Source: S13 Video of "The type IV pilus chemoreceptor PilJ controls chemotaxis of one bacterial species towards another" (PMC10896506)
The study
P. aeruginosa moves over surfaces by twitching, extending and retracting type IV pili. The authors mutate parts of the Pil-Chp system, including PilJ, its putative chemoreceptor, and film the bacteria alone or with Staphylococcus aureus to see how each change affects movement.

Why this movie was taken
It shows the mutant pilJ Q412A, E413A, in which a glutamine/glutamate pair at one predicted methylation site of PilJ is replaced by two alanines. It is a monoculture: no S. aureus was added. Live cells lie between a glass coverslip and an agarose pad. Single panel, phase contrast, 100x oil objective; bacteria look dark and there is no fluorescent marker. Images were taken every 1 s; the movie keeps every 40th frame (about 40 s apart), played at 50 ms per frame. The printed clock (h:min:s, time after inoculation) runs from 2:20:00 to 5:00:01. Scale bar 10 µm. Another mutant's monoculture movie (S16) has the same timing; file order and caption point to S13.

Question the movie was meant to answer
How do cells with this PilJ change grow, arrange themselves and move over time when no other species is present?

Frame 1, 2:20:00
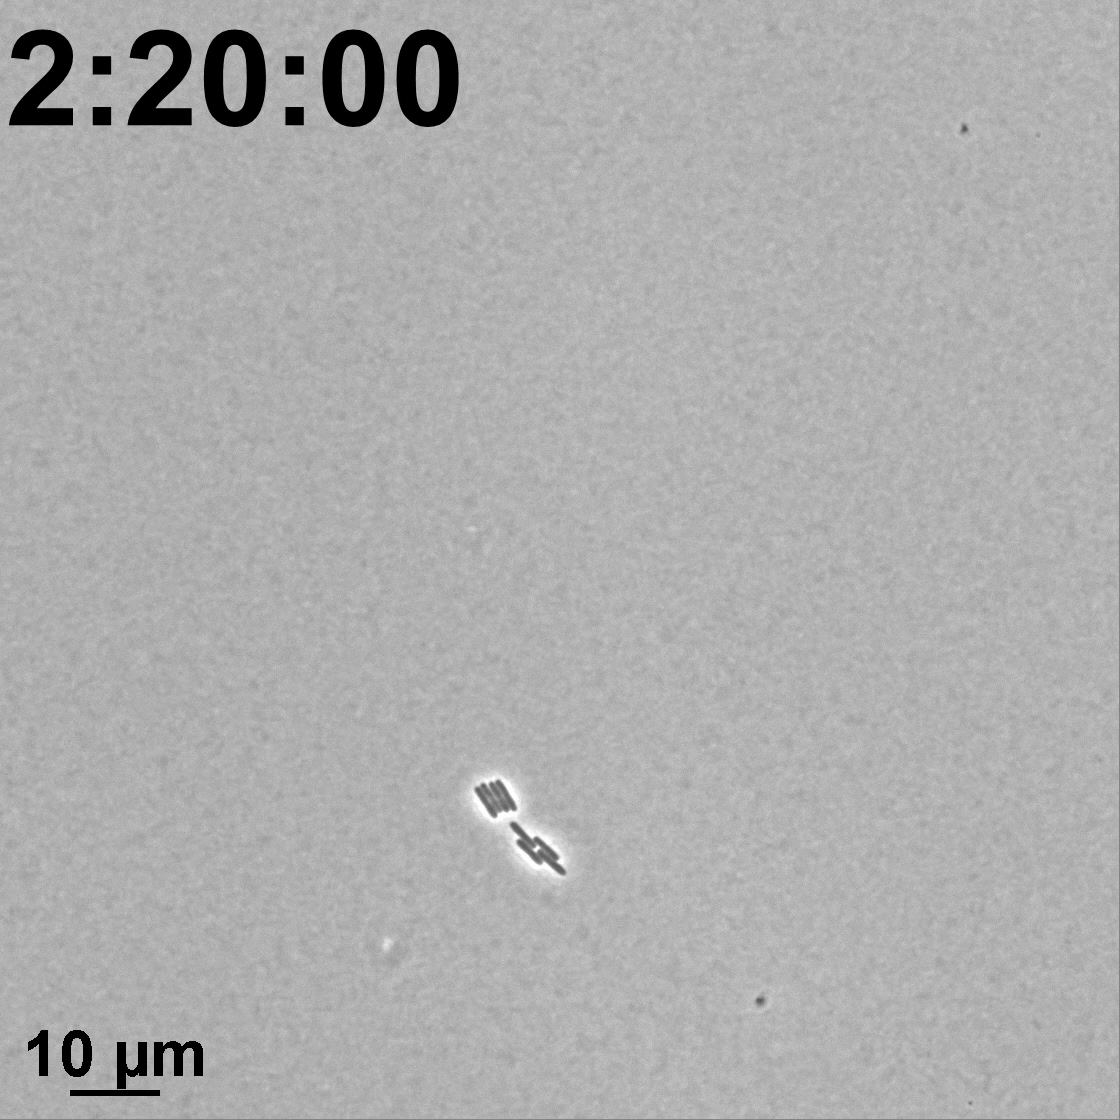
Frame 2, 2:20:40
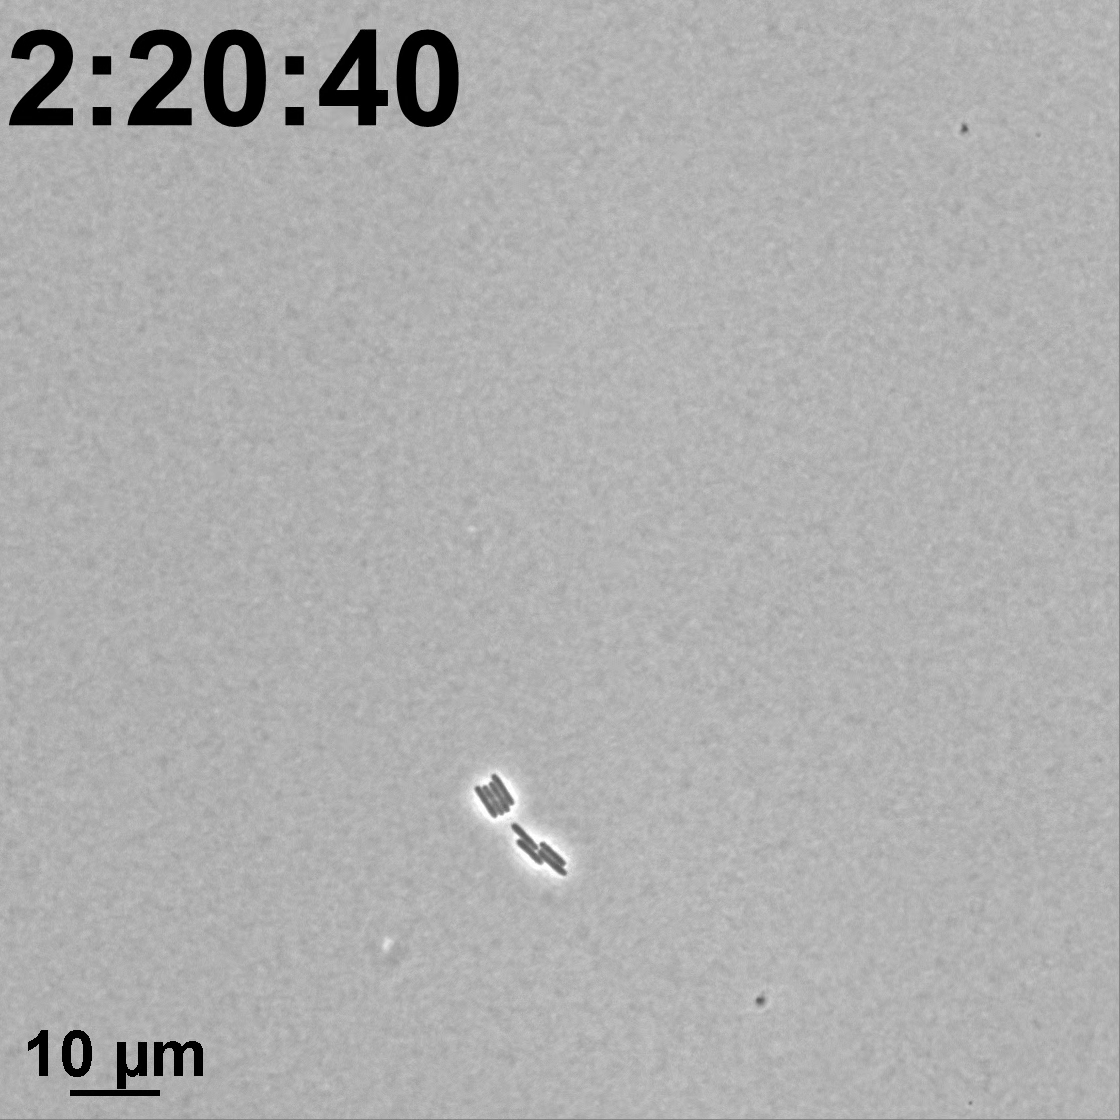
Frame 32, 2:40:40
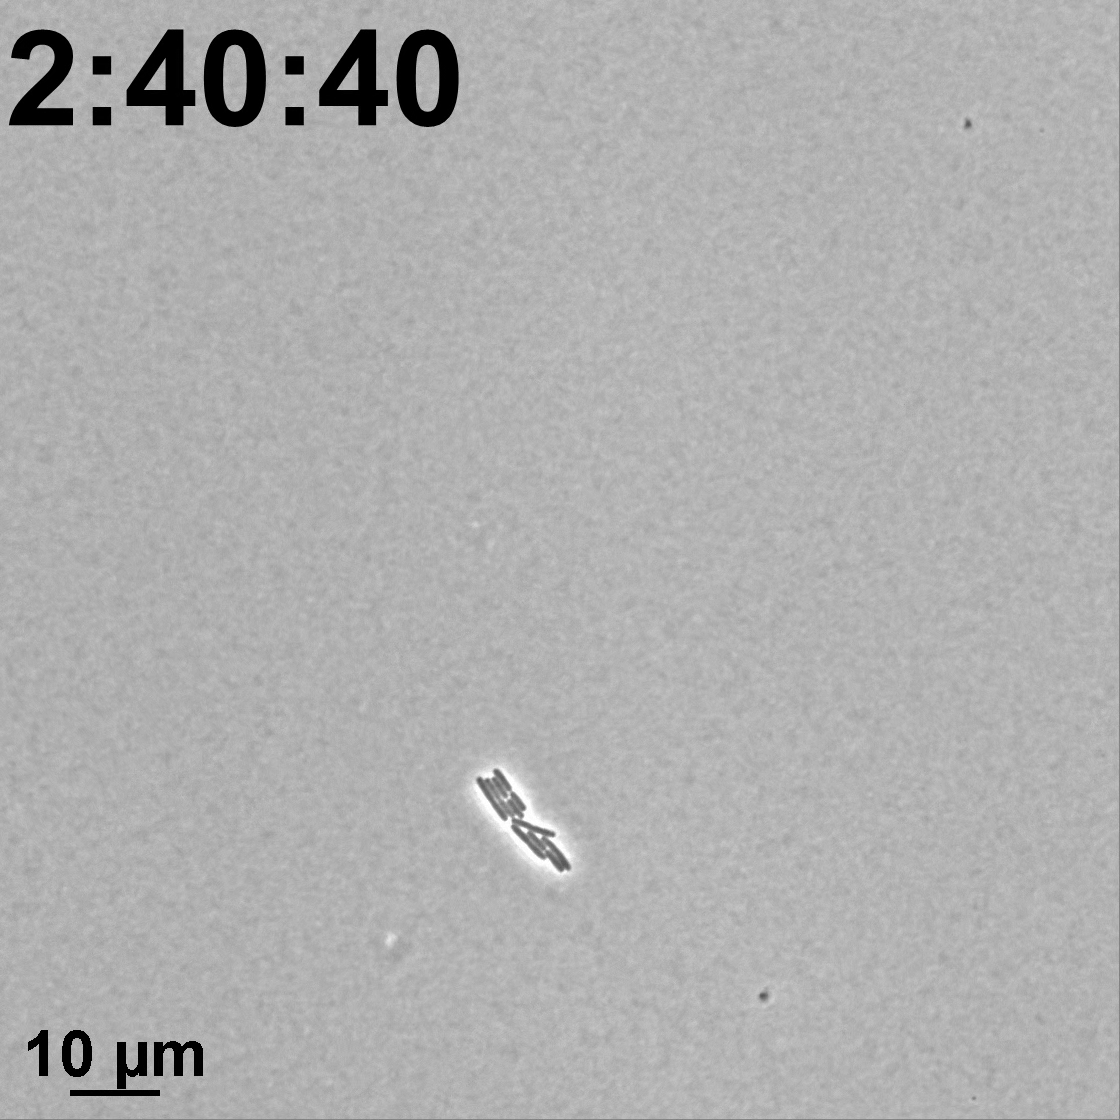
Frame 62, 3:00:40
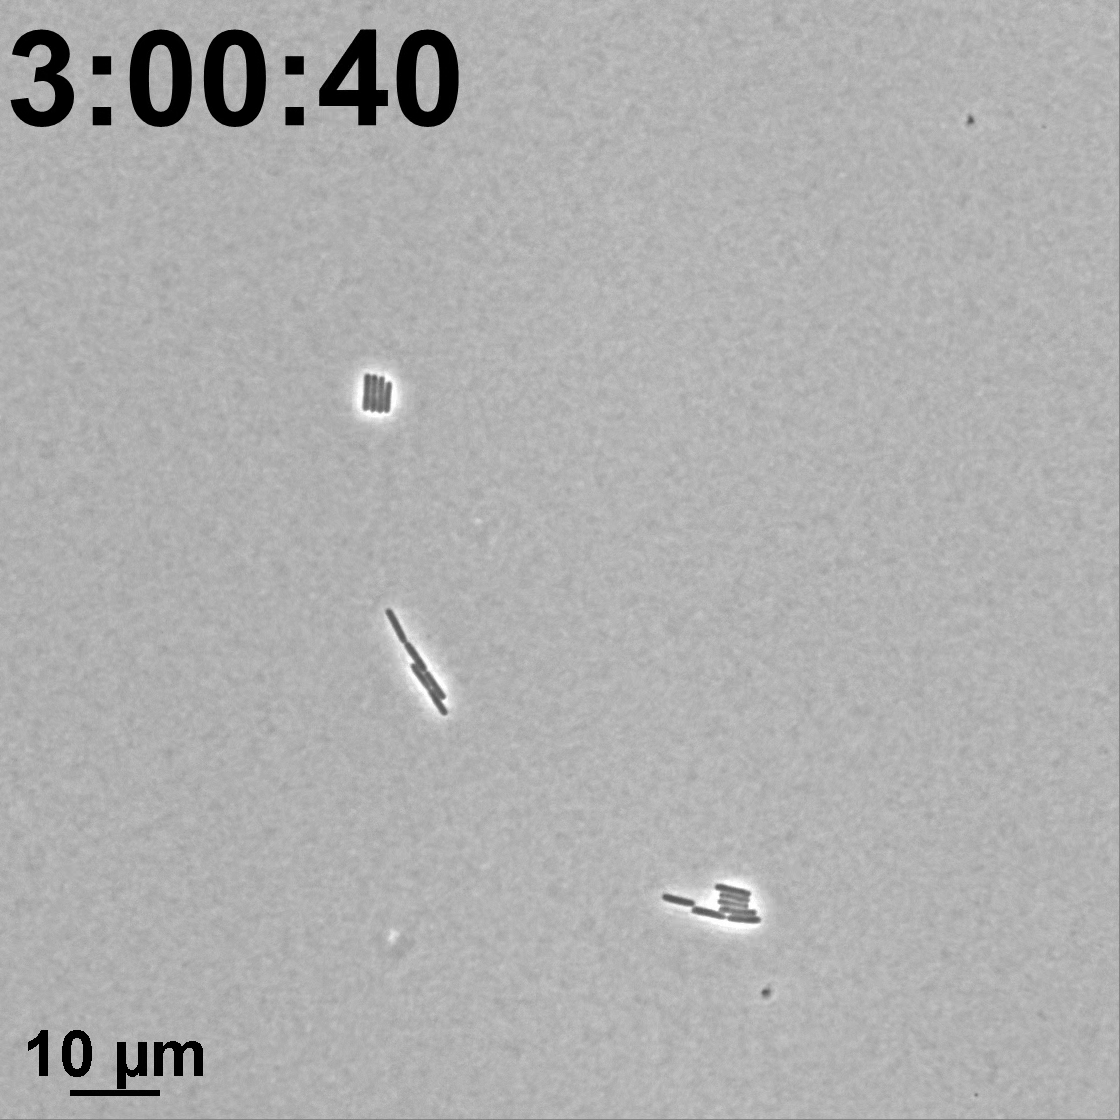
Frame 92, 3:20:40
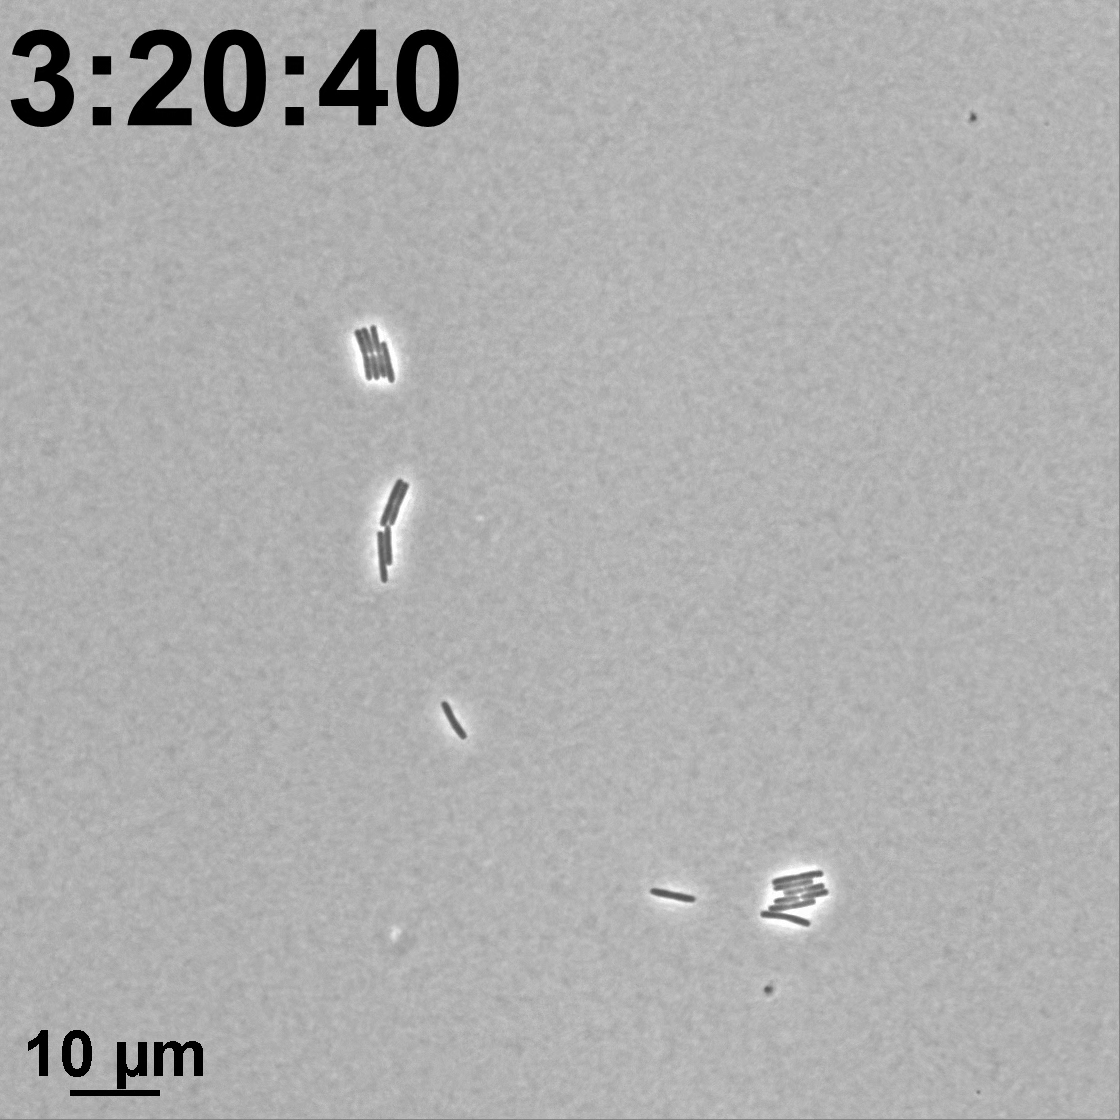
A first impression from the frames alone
The mutant loses microcolony cohesion at only about 12-16 cells. Seen: the packed cluster thins into a chain, parts around 2:52 and travels in opposite directions, with detached groups of one to four rods by 2:56-3:00:40. From then on the cells never rebuild one dominant patch. The summary's comparison with the wild-type monoculture movie (one field each) has the parent still in one patch near 5 h. Inference: losing the 412/413 site may bias PilJ toward an exploratory output even without S. aureus, resembling a cell that already senses a cue. A chance early break-up in this one field is the main alternative.

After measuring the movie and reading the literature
PilJ mutant scatters before building a microcolony
In the one lone-culture movie filmed, bacteria with a change at one methylation site of the pilus receptor PilJ drift apart at about 17 cells, whereas the one filmed normal patch sheds its first cell only at roughly 100 cells, and the source paper already reports this behaviour.

What cannot be tested comes first. There is one field per strain, so replicate break-up sizes, the cause of the scattering and the signalling state of PilJ are beyond these movies.

Wild-type P. aeruginosa between glass and agarose multiplies as a raft and later sends out twitching cells. In the single monoculture movie of pilJ Q412A, E413A the raft barely exists. Two small clusters, about 10 cells, close into a chain, stretch, and at frame 48 (2:51:20) the chain parts at about 17 cells, pieces leaving along both ends. The largest group falls from 0.97 to 0.44 of cell area and to about 0.15 later, whichever joining gap is used, apart from one brief rejoining at 2 µm. The first reader's single starting cluster is wrong: a gap is already there at frame 1.

With static debris removed, at least 10% of cell area lies outside the largest group in 34 of 41 sampled mutant frames, 0 of 29 in wild type, 0 of 46 in growing ΔpilK, 11 of 31 in ΔchpB and 31 of 40 in pilJΔLBD1-2. Wild type is not perfectly cohesive: single cells leave from about frame 90, near 4:50, at roughly 100 cells. ΔchpB first splits at about 3:52 and pilJΔLBD1-2 at about 2:55, the latter with 35-38 cells. So early loss of the raft is not unique to this site. The other movie of the mutant, in coculture, opens already scattered.

The paper says all of this in words: the mutant moves earlier, 'does not form a microcolony', and comes apart 'typically before there are approximately 10 cells'. It also ran the cAMP reporter the reader proposed: about ten-fold above wild type with or without S. aureus. PilJ level is similar.

An output-on receptor is inferred, not seen. High cAMP favours it, as does raft exit by wild type near S. aureus (PMC6910820). Against it: cAMP does not track motility across mutants, ΔLBD1-2 scatters at two-fold cAMP, half of ΔpilK microcolonies are hypermotile though the model draws ChpA as dampened there, and this mutant shows no bias toward S. aureus. Reduced adhesion has not been tested.

Figures 2-6, S3 Fig and the raw blot were opened; none plots break-up size. What is left as new is one numerical curve per strain. Verdict: real, already in the source paper, low interest.

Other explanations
1. Chance early break-up in one field: S14 scattered (1 of 1) and the paper's 'typically' speak against; about 0.04.
2. Wild type breaks up at the same size: against, intact from about 20 to about 100 cells in the one field; not excluded below 20 cells or for other fields; about 0.03.
3. Weaker cell-cell adhesion or matrix: untested. Cells travel in opposite directions and re-contact without rebuilding a patch, compatible with either; about 0.2 as a contributor.
4. Flagella: the ΔflgK double mutant is reported to behave the same, in coculture (S15 not opened); about 0.03.
5. High cAMP follows from twitching rather than causing it: untested; the reporter is already about 7-8-fold at t = 0 (Fig 5E), against it but not decisive.
6. Dish-to-dish variation, as the authors report for ΔpilK: not testable with one field; lowers weight on any comparison between strains.

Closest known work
PMC10896506 (opened, nearest): same strain, same movie, same statement, and the cAMP reporter. Left as new: only a numerical cluster-size curve of one field. PMC6910820 (opened): wild type stays in a raft and exits as single cells on nearing S. aureus; cue-induced and later, no PilJ site mutant. PMC12632253 (opened, review): PilJ methylation sites act differently; passages read hold no break-up data. PMC12607626 (opened): pilU mutants have high basal cAMP; passages read hold no microcolony break-up. PMC5515259 and PMC11868832 (abstracts only): nutrients or PilU alter microcolony formation.

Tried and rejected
Two segmentation runs returned nothing and were redone lighter (24, 39). First scale-bar reading failed for three movies (12), fixed in 39. Largest-cluster fraction alone hides small detachments from a big patch, so detached area was measured too (39) and wild type viewed by eye (40); this moved the wild-type and ΔchpB onsets earlier than I first wrote. In wild type at frames 103-109 the joining gap merges nearby loose cells into the patch, so late small detachments are undercounted. Zoom panels in a check were cropped too low for counting. S13 loses cells under the clock and at the top edge, which lowers late totals.

